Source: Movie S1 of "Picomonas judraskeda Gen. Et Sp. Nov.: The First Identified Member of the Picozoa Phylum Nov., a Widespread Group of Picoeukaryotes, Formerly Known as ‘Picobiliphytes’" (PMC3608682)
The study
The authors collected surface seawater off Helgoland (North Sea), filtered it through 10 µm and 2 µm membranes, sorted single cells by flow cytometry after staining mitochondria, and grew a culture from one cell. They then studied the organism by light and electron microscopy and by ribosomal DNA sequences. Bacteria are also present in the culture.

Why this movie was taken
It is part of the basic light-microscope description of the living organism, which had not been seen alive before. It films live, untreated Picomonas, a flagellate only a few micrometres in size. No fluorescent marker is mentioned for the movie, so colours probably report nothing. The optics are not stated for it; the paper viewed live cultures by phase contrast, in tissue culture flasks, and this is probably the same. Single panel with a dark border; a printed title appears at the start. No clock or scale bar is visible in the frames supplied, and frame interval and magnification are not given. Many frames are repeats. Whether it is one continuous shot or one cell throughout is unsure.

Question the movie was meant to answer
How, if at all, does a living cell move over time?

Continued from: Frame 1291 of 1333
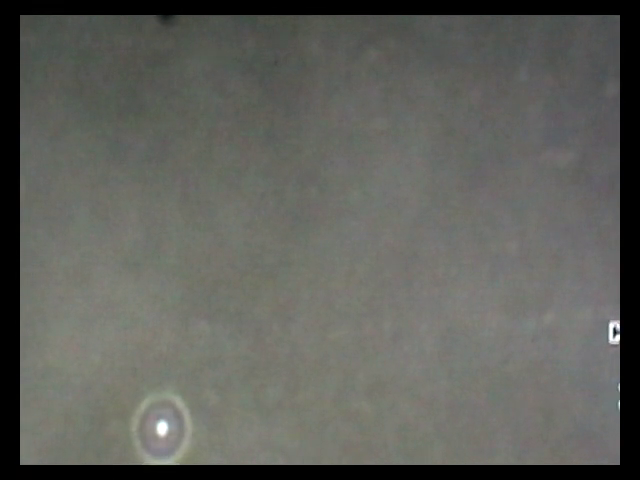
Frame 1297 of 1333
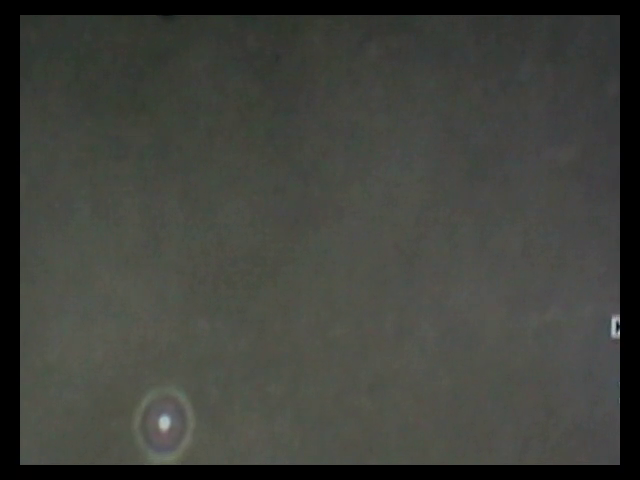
The cell has stopped after its skedaddle. Its small oblique shift, under a tenth of its ringed length, is matched almost exactly by the edge of the scale bar, so the recorded image moved and the cell stayed put. Its long axis also holds its direction. Since viscosity allows no coasting, the strong flagellar beat that drove the flight has probably shut off or dropped to no net thrust. The switch is therefore abrupt at both ends of the burst, though slow motion makes this a very brief look at the pause.

The ringed outline keeps its size, so the cell shows no sign of leaving its new depth, and its dimming follows the fade-out.

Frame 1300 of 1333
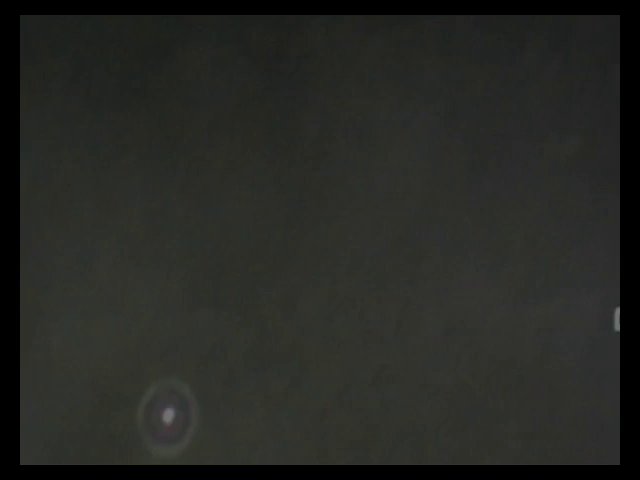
The cell remains stopped after its skedaddle. Its oblique shift, about a tenth of its ringed length, is again matched by the scale-bar edge to within a small fraction of the body, so the recorded image moved and the cell did not swim. With viscosity allowing no coasting, flagella that are idle or giving no net thrust still fit, and the steady long axis gives no sign of lopsided beating. The ringed outline is nearly the same size, so the cell shows no depth change. Its bright centre looks slightly slanted as the fade-out deepens, which is too small and ambiguous to call a roll.

The same slant, oblique creep and fade ended the first shot, as expected for the same event replayed slowly. The movie therefore shows one skedaddle twice, but two separate rounds of jump and drag by the same cell, the first of which ended in a long rest instead of a flight. It cannot tell us how long the cell rests after a flight or how often a drag leads to one.

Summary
Picomonas swims in bursts between rests. Flagellar bending is the likely motor, and viscosity stops a cell this small almost as soon as thrust ends, so each start and stop should report a change in beating. No beat is resolved here. Real times are unknown, so I give frame numbers.

The two sequences are the same footage of one cell. From about frame 650 the slow-motion sequence replays the first shot at two-fifths speed, and its opening (424–650) shows what happened just before the first shot began. In true order, the cell rests, jumps about one body length (472–478), waits, drags back about five body lengths (about 499–553) and rests for a long time (to 1126; first shot 103–292). It then jumps again, little more than a body length (1129–1135; 292–298), waits, drags back close to five body lengths (1150–1206; about 301–325) and pauses (to 1267; 349). Finally it skedaddles some sixteen body lengths (by about 1285; 358) and stops until the fade-out.

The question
The movie answers the question for one cell. A living, untreated cell moves intermittently: long rest, sudden short jump, short wait, slower reversed drag, then either another long rest or a pause and fast flight with an abrupt stop. The jump takes no more than about one step of the original video, and the flight is very roughly ten times faster than the drag. The best evidence is frames 1129–1291, where the scale bar separates swimming from image movement, and 472–553, where the moving background does. The zoom-out just before the second jump is not a movement of the cell.

How the flagella produce these modes is not shown. Actual speeds cannot be given, because the original frame interval is unknown and the scale bar is cut off. Two jump-and-drag rounds and one flight, all by one cell, cannot establish how often the cycle repeats, how much cells vary or what triggers it.

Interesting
1. Two rounds of jump, wait and drag are alike in distance, direction and pace, yet only the second leads to flight. Jump and drag may be one coupled programme, with the flight a separate decision made in the pause (about 1206–1267), perhaps under calcium control. I am fairly sure of the two rounds and the pause; their control is a guess. High-speed imaging of many cells, with external calcium lowered, would show how often a drag leads to flight and whether calcium sets it.

2. A thin, sometimes curved line lies off one end at rest (889–1039). That end leads in the jump and trails in the drag and the flight. It could be a flagellum, so the anterior half might trail. I am moderately sure it is a flagellum and unsure about polarity. High-speed interference contrast with a live nuclear or mitochondrial stain would show which end leads.

3. During the long rest the cell stays within about half a body length, and its axis holds within a few degrees while in sharp focus, in the first shot too, where slowing cannot explain it. Light attachment to the surface could resist Brownian turning, and the jump could be its release. My confidence is low. Comparing rotation and jumps on coated, non-stick surfaces and in mid-water would test it.

